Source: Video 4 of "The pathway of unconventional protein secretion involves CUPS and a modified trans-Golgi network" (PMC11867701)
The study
The authors ask how starved yeast (Saccharomyces cerevisiae) build the compartment for unconventional protein secretion (CUPS), which is marked by the protein Grh1, and which other membranes take part. They combine mutants, secretion assays and live imaging.

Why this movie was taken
It is part of the basic description of CUPS in live cells late in starvation. Cells express Grh1-2xGFP (green), with no mutation in the pathway described, and were kept in 2% potassium acetate for 3 h. They were imaged at room temperature by super-resolution confocal live imaging microscopy (SCLIM), with optical sections 100 nm apart, deconvolved and rendered in 3D. This is a close-up of one small region of a larger field, at around time point 50 of the series. Single panel; one grid unit is 0.246 µm. The coloured arrows at lower left are the X, Y and Z axes, not signal. Stated interval 20 s, played at 60× speed; no clock is printed, and the exact start and end times are not given.

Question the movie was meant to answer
What are the shape and behaviour of Grh1-labelled structures over time in late starvation?

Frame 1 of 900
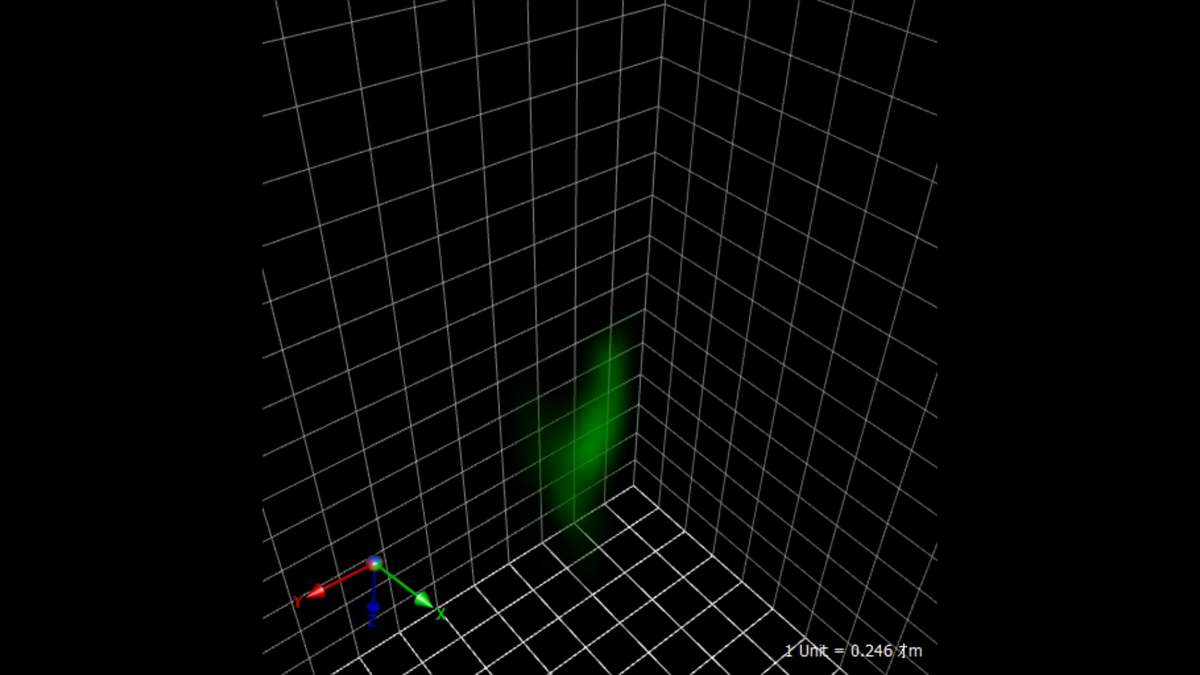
In growing budding yeast, Grh1, the yeast GRASP protein, sits on early Golgi membranes and near ER exit sites, attached to the cytosolic face with its partner Bug1. In other work, moving cells to potassium acetate, which removes glucose and nitrogen, gathers Grh1 into a few larger CUPS. By electron microscopy at 2.5 h these are convoluted networks of tubules and vesicles, roughly spherical, with a central cavity and an average diameter near 200 nm; about half are engulfed by a large curved saccule (PMC4868542). They largely lack the usual Golgi glycosylation enzymes. CUPS are needed to export proteins that lack a signal peptide, such as Acb1 and SOD1, and so never enter the ER. The movie asks whether a CUPS, after 3 h of starvation, is a fixed body or a membrane system that keeps changing shape.

Here Grh1 is already concentrated in one compartment, with a dense core that continues into a narrower extension and a dimmer flank beside it. It measures roughly 0.8 µm along the optical axis but only about 0.2-0.3 µm across, so much of its length is probably axial blur, and the width is the safer guide to size. Core plus flank still suggest several connected or closely packed membranes with uneven Grh1. Grh1 alone cannot show whether they are continuous, and one time point cannot show whether the extension is growing, retracting or stable.

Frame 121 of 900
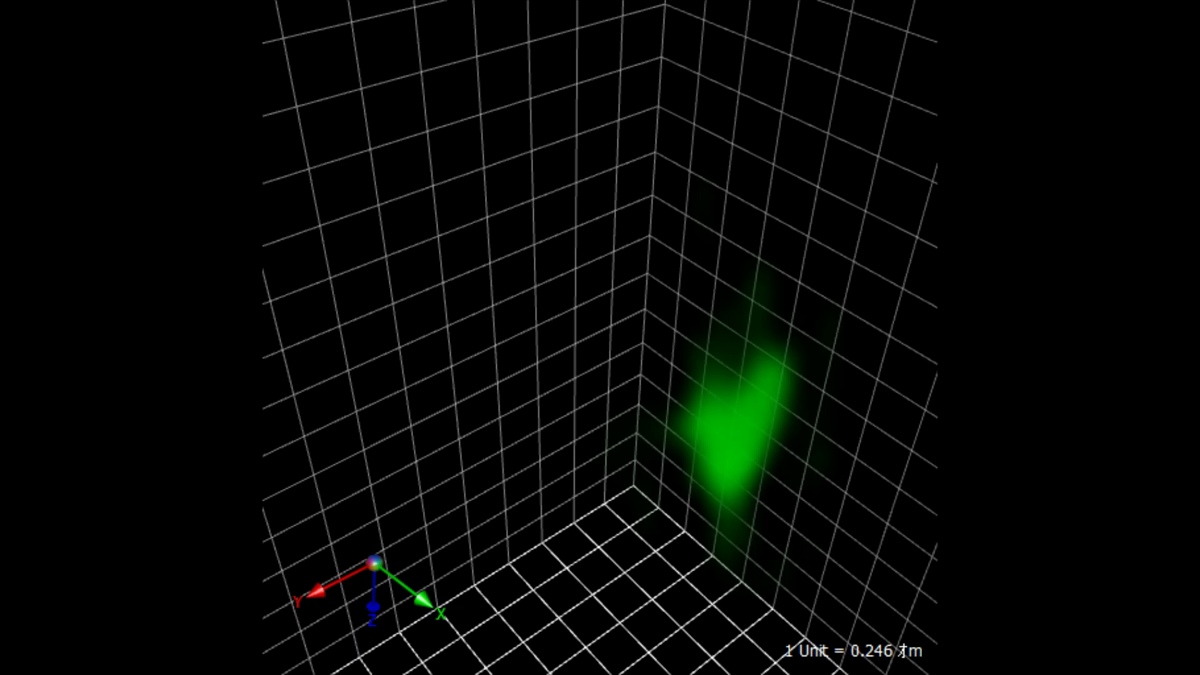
The CUPS is remodelling its membranes, so the extension seen at the start was one passing shape rather than a fixed arm. Grh1 first spreads into a dim, rounded patch, then concentrates in a dense rod beside a fainter strand. It later broadens and ends as two Grh1-rich arms meeting at a common base. Probably tubules and cisternae bend, slide past one another, or join and part, but Grh1 alone cannot separate fusion from close packing.

Grh1 signal is stronger now than at the start, which could mean recruitment from the cytosol or other membranes, tighter packing, or better focus. The compartment shifts slowly at first, then by roughly a micrometre between the rod and broad forms. With no cell outline, movement of the whole cell, or a second CUPS entering the region, could explain that step. Translation alone would not produce the rod-to-two-armed change, although rotation could contribute.

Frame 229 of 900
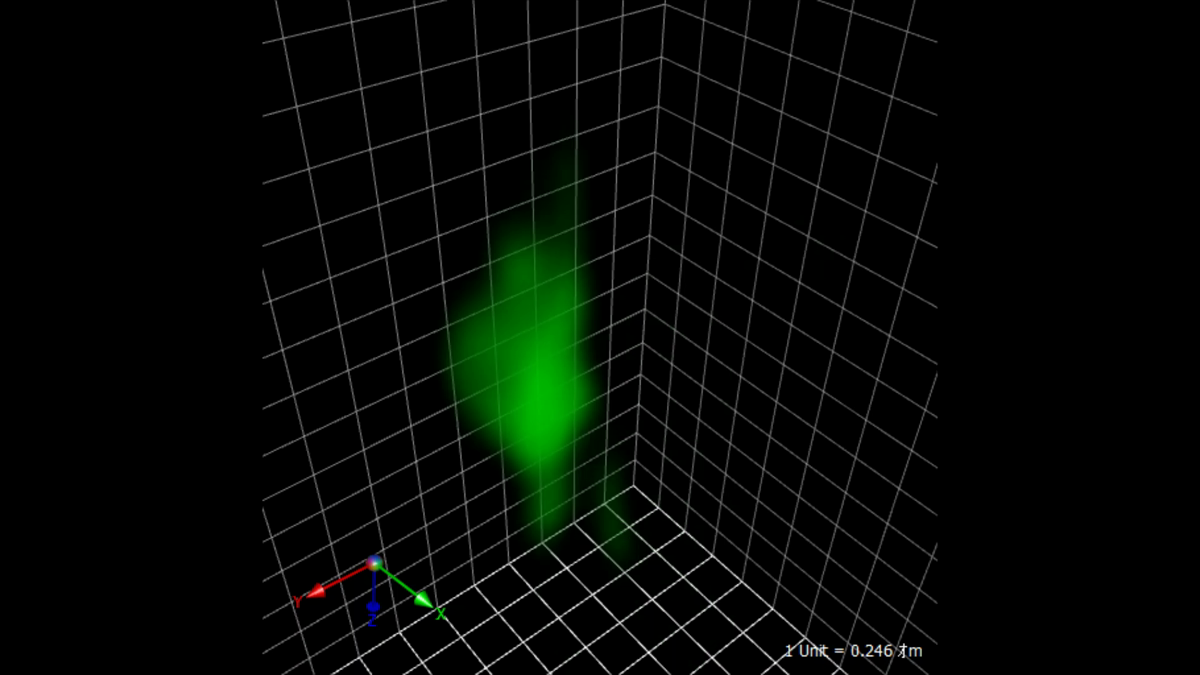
The CUPS keeps redistributing Grh1 among its membranes while staying one main compartment. The two arms give way to a long, dense rod with a dimmer flank. Grh1 then gathers into a shorter core with fainter prongs, and finally spreads into a broad, sheet-like body around a brighter centre. This recurring core-and-flank pattern fits tubules or curved cisternae that bend and repack, with Grh1 shifting between dense and sparse regions. A faint strand now lies apart from the main body. It could be a detached vesicle or tubule, or still be joined through membrane with too little Grh1 to detect.

The compartment drops to the edge of the imaged volume twice, part of it probably being cut off, and comes back each time, with sideways steps of up to nearly a micrometre. In a wider view of the same sample (Video 2), a neighbouring Grh1 structure shifts by only about 0.2 µm or less per step, so sideways drift of the whole sample is unlikely. Movement of this cell, or of the CUPS within it, remains possible, although glucose-starved yeast restrict movement of large particles (PMC4811765). In the last step the summed signal roughly doubles while the peak hardly changes, so more Grh1-bearing membrane has probably come into view or nearer the viewer, and no Grh1 loss is implied.

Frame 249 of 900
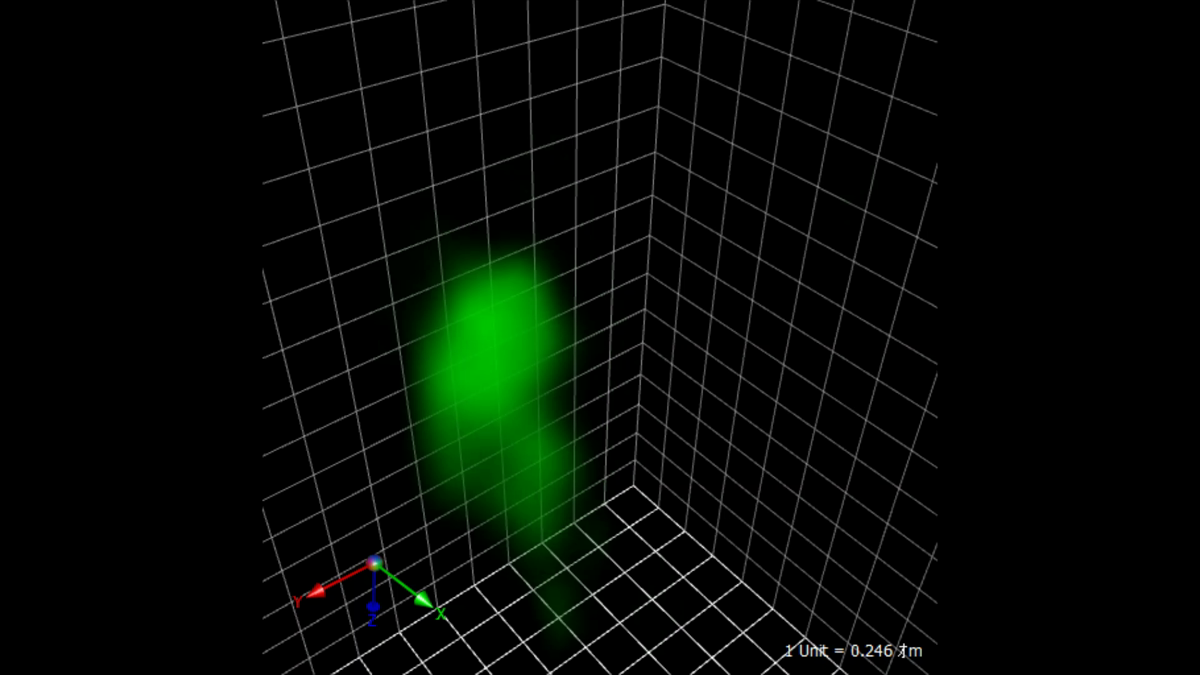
The CUPS shifts its Grh1-dense zone from one end of the compartment to the other within about 40 s, only two time points. First the sheet-like body fills out: the dense centre lengthens into a ridge, and a separate prong rises from the dim flank. By the next time point Grh1 is concentrated in a compact, rounded core at the opposite end, trailing two dimmer prongs.

Membranes folding together at that end could produce this, as could Grh1 spreading along connected membrane, since a peripheral protein can probably diffuse a micrometre in seconds. Tumbling of the whole CUPS could also swap its ends, but would not by itself turn a ridge into a rounded core, and so far the long direction has stayed close to the optical axis, more like axial blur than a turning rod. Summed signal rises by about half in the first step while the peak barely changes, so labelled membrane has been added to the visible body, by recruitment or by coming into focus, rather than only rearranged.

The faint strand gives way to a dim spot, then a faint tail lies below the prongs. This could be one element separating and rejoining, or unrelated small carriers; 20 s sampling cannot link them.

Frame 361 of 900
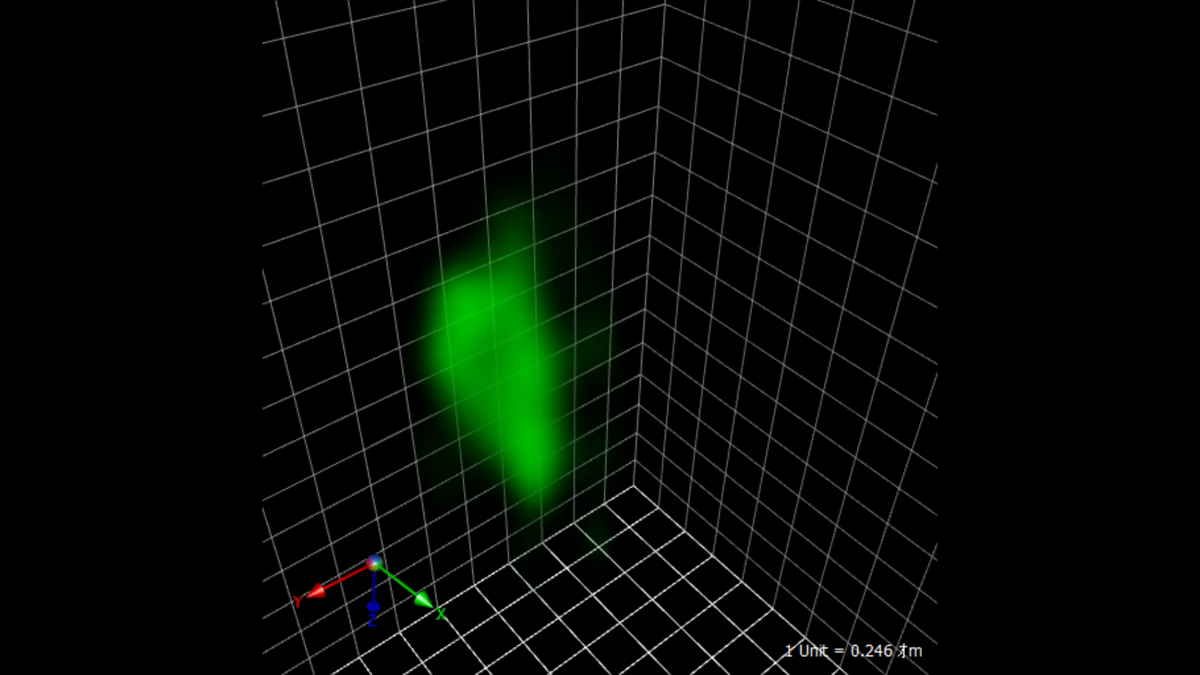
The CUPS keeps moving Grh1 between its parts over the next four minutes or so, and this time its main body stays within about half a micrometre. That makes whole-cell movement a weaker explanation for the shape changes, although rotation in place remains possible.

The rounded core first lengthens, then shortens into a compact ovoid. Grh1 next spreads into a dim, two-lobed body with one dense tip, regathers into a short rod beneath a faint strand, and moves into the upper end. Now two dense zones, one high and one at the lower tip, are joined by continuous signal. The dim stage reverses within about 40 s, so it probably reflects spreading, focus or exchange with cytosolic Grh1 rather than lasting loss. Repeated returns to similar forms suggest flexible tubules or cisternae rearranging, not one-way maturation.

A faint spot recurs near the lower edge while the main body changes. It may be a persistent neighbouring membrane rather than a succession of passing carriers, but its dimness leaves background or a deconvolution artefact possible.

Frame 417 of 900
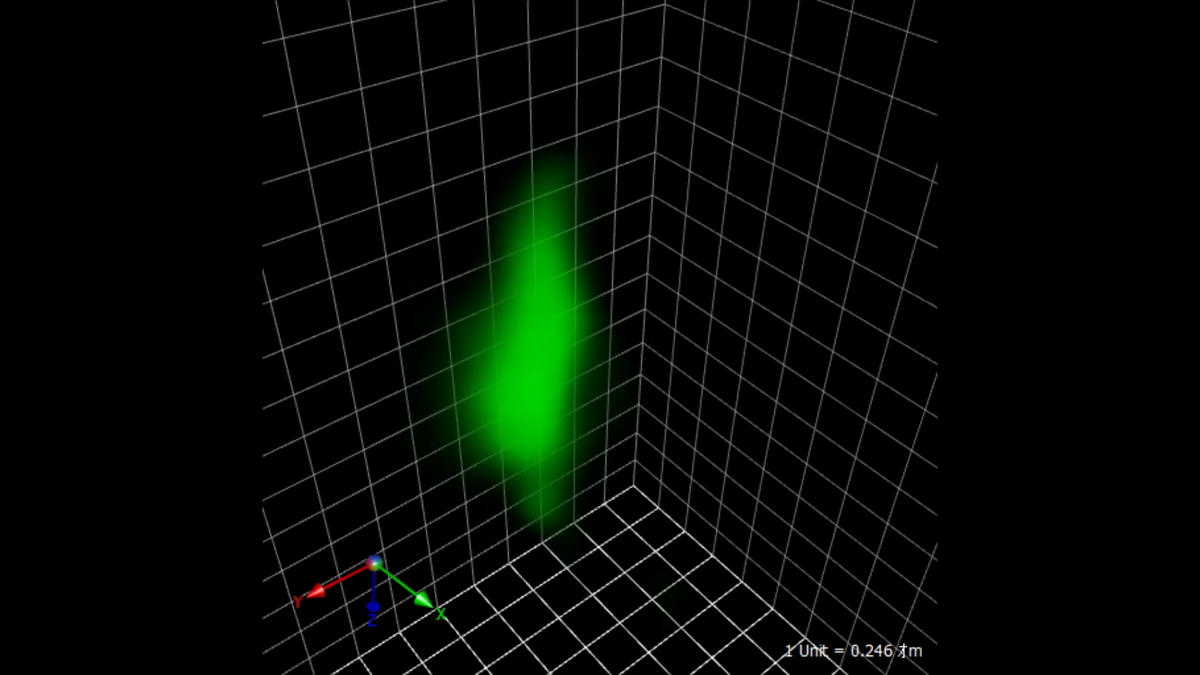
The CUPS opens into separate Grh1-rich arms and closes again in about two minutes. From the two-zoned form it fills out into a broad head with a tapered tip, narrows lengthwise, then divides into two near-parallel arms joined at the base. Next, Grh1 lines a loop-like outline around a dimmer middle. One time point later it is concentrated in a compact core with dim flanks, and now in a long, dense ridge.

The dimmer middle suggests tubules or a curved cisterna around Grh1-poor space, which would fit the central cavity seen by electron microscopy (PMC4868542), although a true cup or ring is unproven. Folding inward could produce the core, as could viewing a sheet or loop edge-on after rotation. The ridge is both long and bright, so compaction alone may not explain its signal; recruitment or overlap along the line of sight could add to it. Its length runs along the optical axis, where blur is greatest.

A faint tail briefly extends from the lower tip, is replaced by a separate spot, and is present again under the compact core and as the tapered tip of the ridge. This suggests a thin tubule or neighbouring carrier, without proving detachment.

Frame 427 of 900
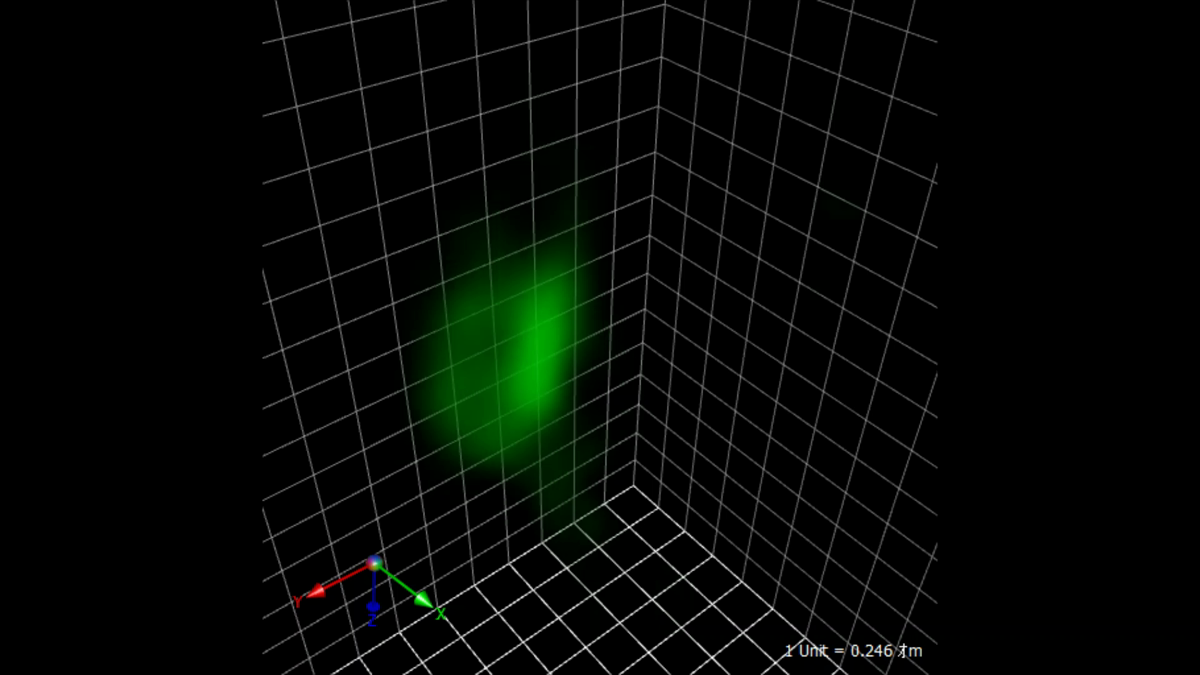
The CUPS unfolds from a long, dense ridge into a short Grh1-rich rod beside a broad, dim flank, within a single 20 s step. The rod stays near the middle of the former ridge while the flank widens to about half a micrometre on one side and the upper extension fades almost completely. Movement of the whole cell would shift every part together, so it cannot account for this.

A curved cisterna that was folded or edge-on, and has now opened or turned broadside, would explain both the spreading and the dimming, and favours overlap as part of the ridge's brightness. Grh1 spreading over connected membrane, release to the cytosol or a focus change could add to the dimming; 20 s is probably too short for Grh1 breakdown to matter.

A faint tail still leaves the lower end, as it did under the ridge's tapered tip, so it may be a lasting thin tubule.

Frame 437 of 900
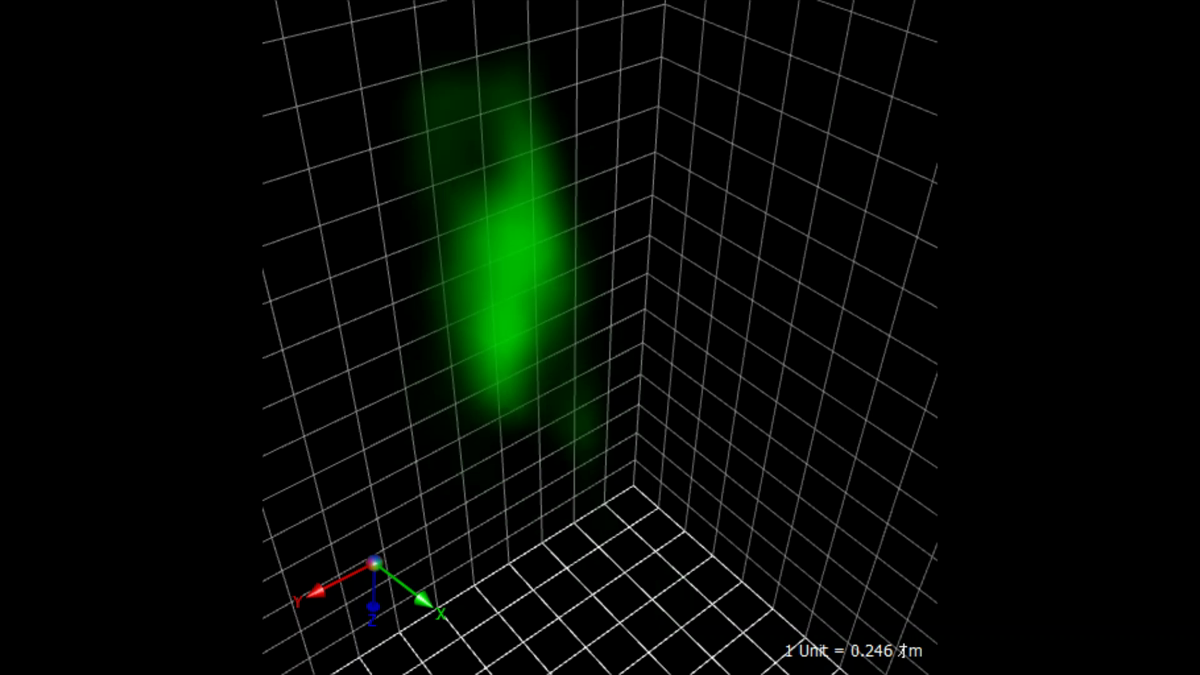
The CUPS gathers back into a long, dense body within one 20 s step, reversing most of the last unfolding. The broad lower flank is lost as Grh1 fills a thick core, and the upper extension returns, reaching well over half a micrometre higher than before. A dim arm lies beside it, faintly joined near the top across a darker gap, so the loop-like arrangement recurs, again fitting curved tubules or a cisterna edge around Grh1-poor space.

The rapid recovery of signal argues against lasting Grh1 loss. Refolding or turning edge-on probably contributes, with recruitment or better focus still possible.

The lower edge and the faint tail both rise by roughly a quarter of a micrometre, suggesting some shared cell or focus movement, but the upper end extends much further, so shape or orientation must also change. The tail now looks nearly separate, weakening my lasting-tubule reading: it may be a neighbouring carrier or be joined by a Grh1-poor neck.

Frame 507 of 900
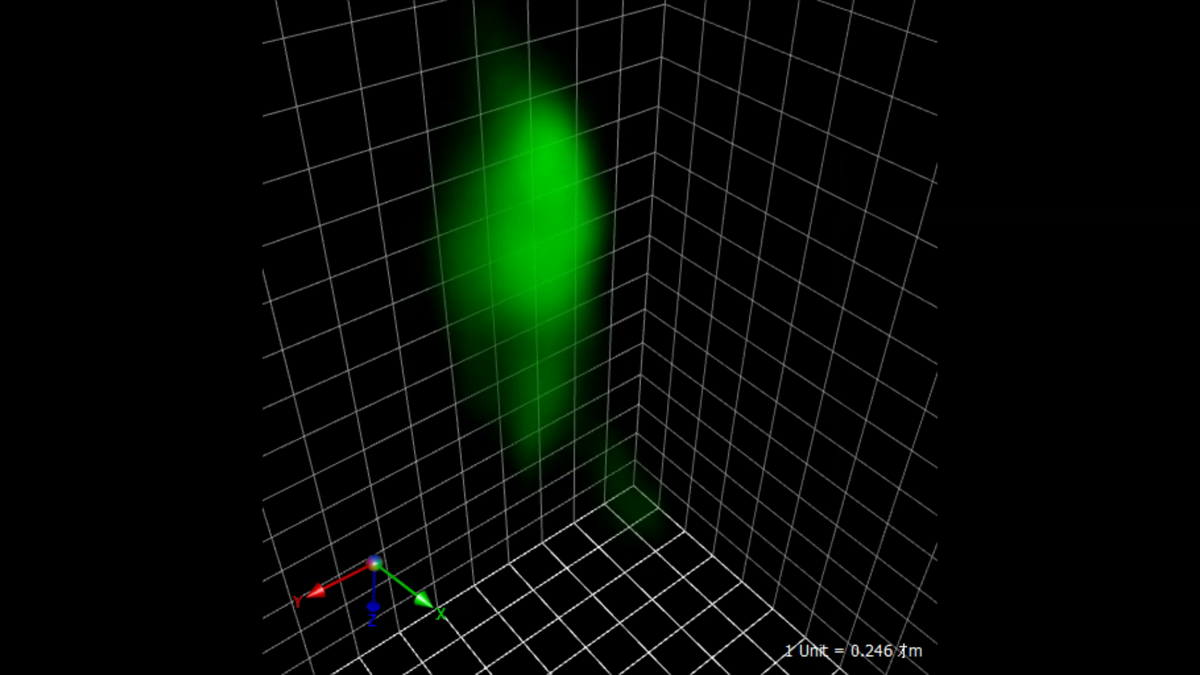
The CUPS goes through another cycle of spreading, splitting and regathering in a little over two minutes, still as one main compartment. Grh1 first concentrates in the upper body between diverging prongs. Within about 20 s it spreads into a broad, much dimmer patch, which resolves into two near-parallel arms joined lower down. Both arms brighten, then Grh1 favours a single rod at the lower end and, about 20 s later, a thick upper core above a dim extension.

The two-armed form keeps returning, probably because flexible tubules or the edges of a curved cisterna separate and fold together again. The last switch of ends could reflect such folding, Grh1 redistributing along connected membrane, or tumbling. Recovery from the dim stage again argues against lasting loss.

The lower extension and a fainter spot beyond it are now visible together, so they are probably distinct elements. This favours a neighbouring carrier for the spot, though a Grh1-poor link remains possible.

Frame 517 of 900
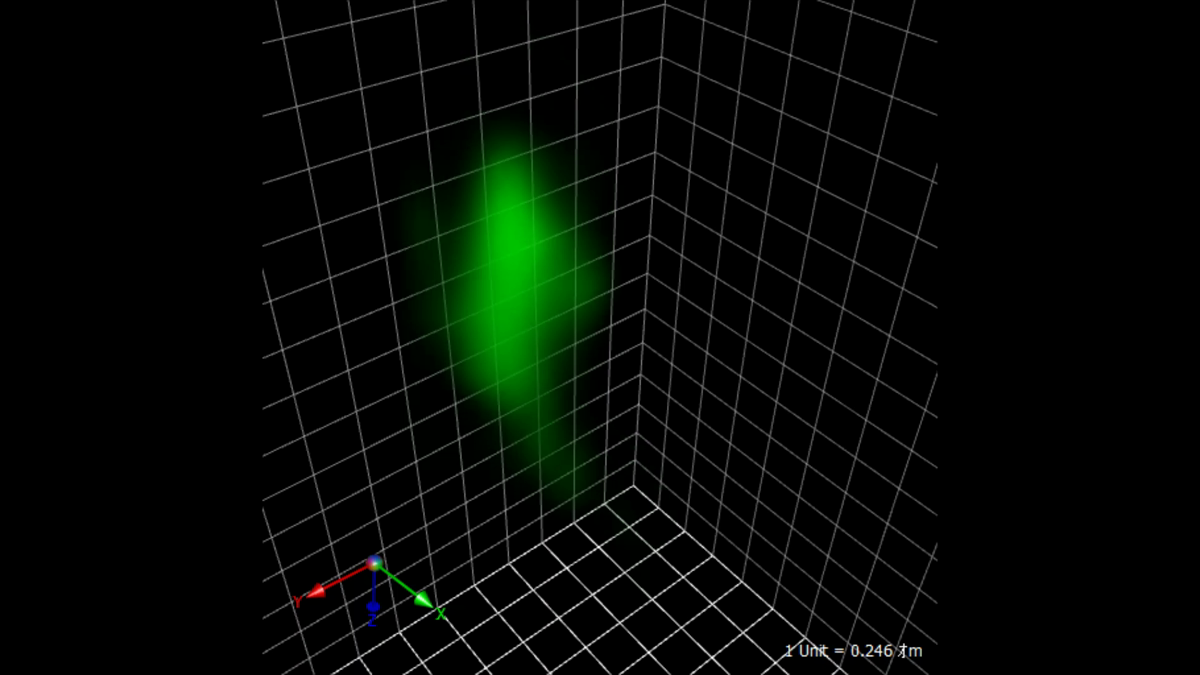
The CUPS draws its Grh1-rich membrane from a thick upper core into a narrower, spindle-shaped rod within one 20 s step. The upper extension disappears and the dense zone settles lower. A short bulge now projects from one flank, and a very faint strand lies beyond the other. The whole compartment may have moved slightly, but opposite changes on its flanks also require reshaping or rotation. A curved cisterna turning edge-on, with tubules separating from its sides, would fit.

Peak signal is nearly unchanged while the bright area shrinks, so Grh1 remains concentrated in the rod. Some may have spread into dim membrane, left for the cytosol, or moved out of focus.

The lower end now continues into a slanting tail toward the former spot's position, where only a trace remains. The spot may have touched or joined the CUPS, or faded as the extension swung across. This reopens the possibility of a Grh1-poor link, but continuous blurred signal cannot prove fusion.

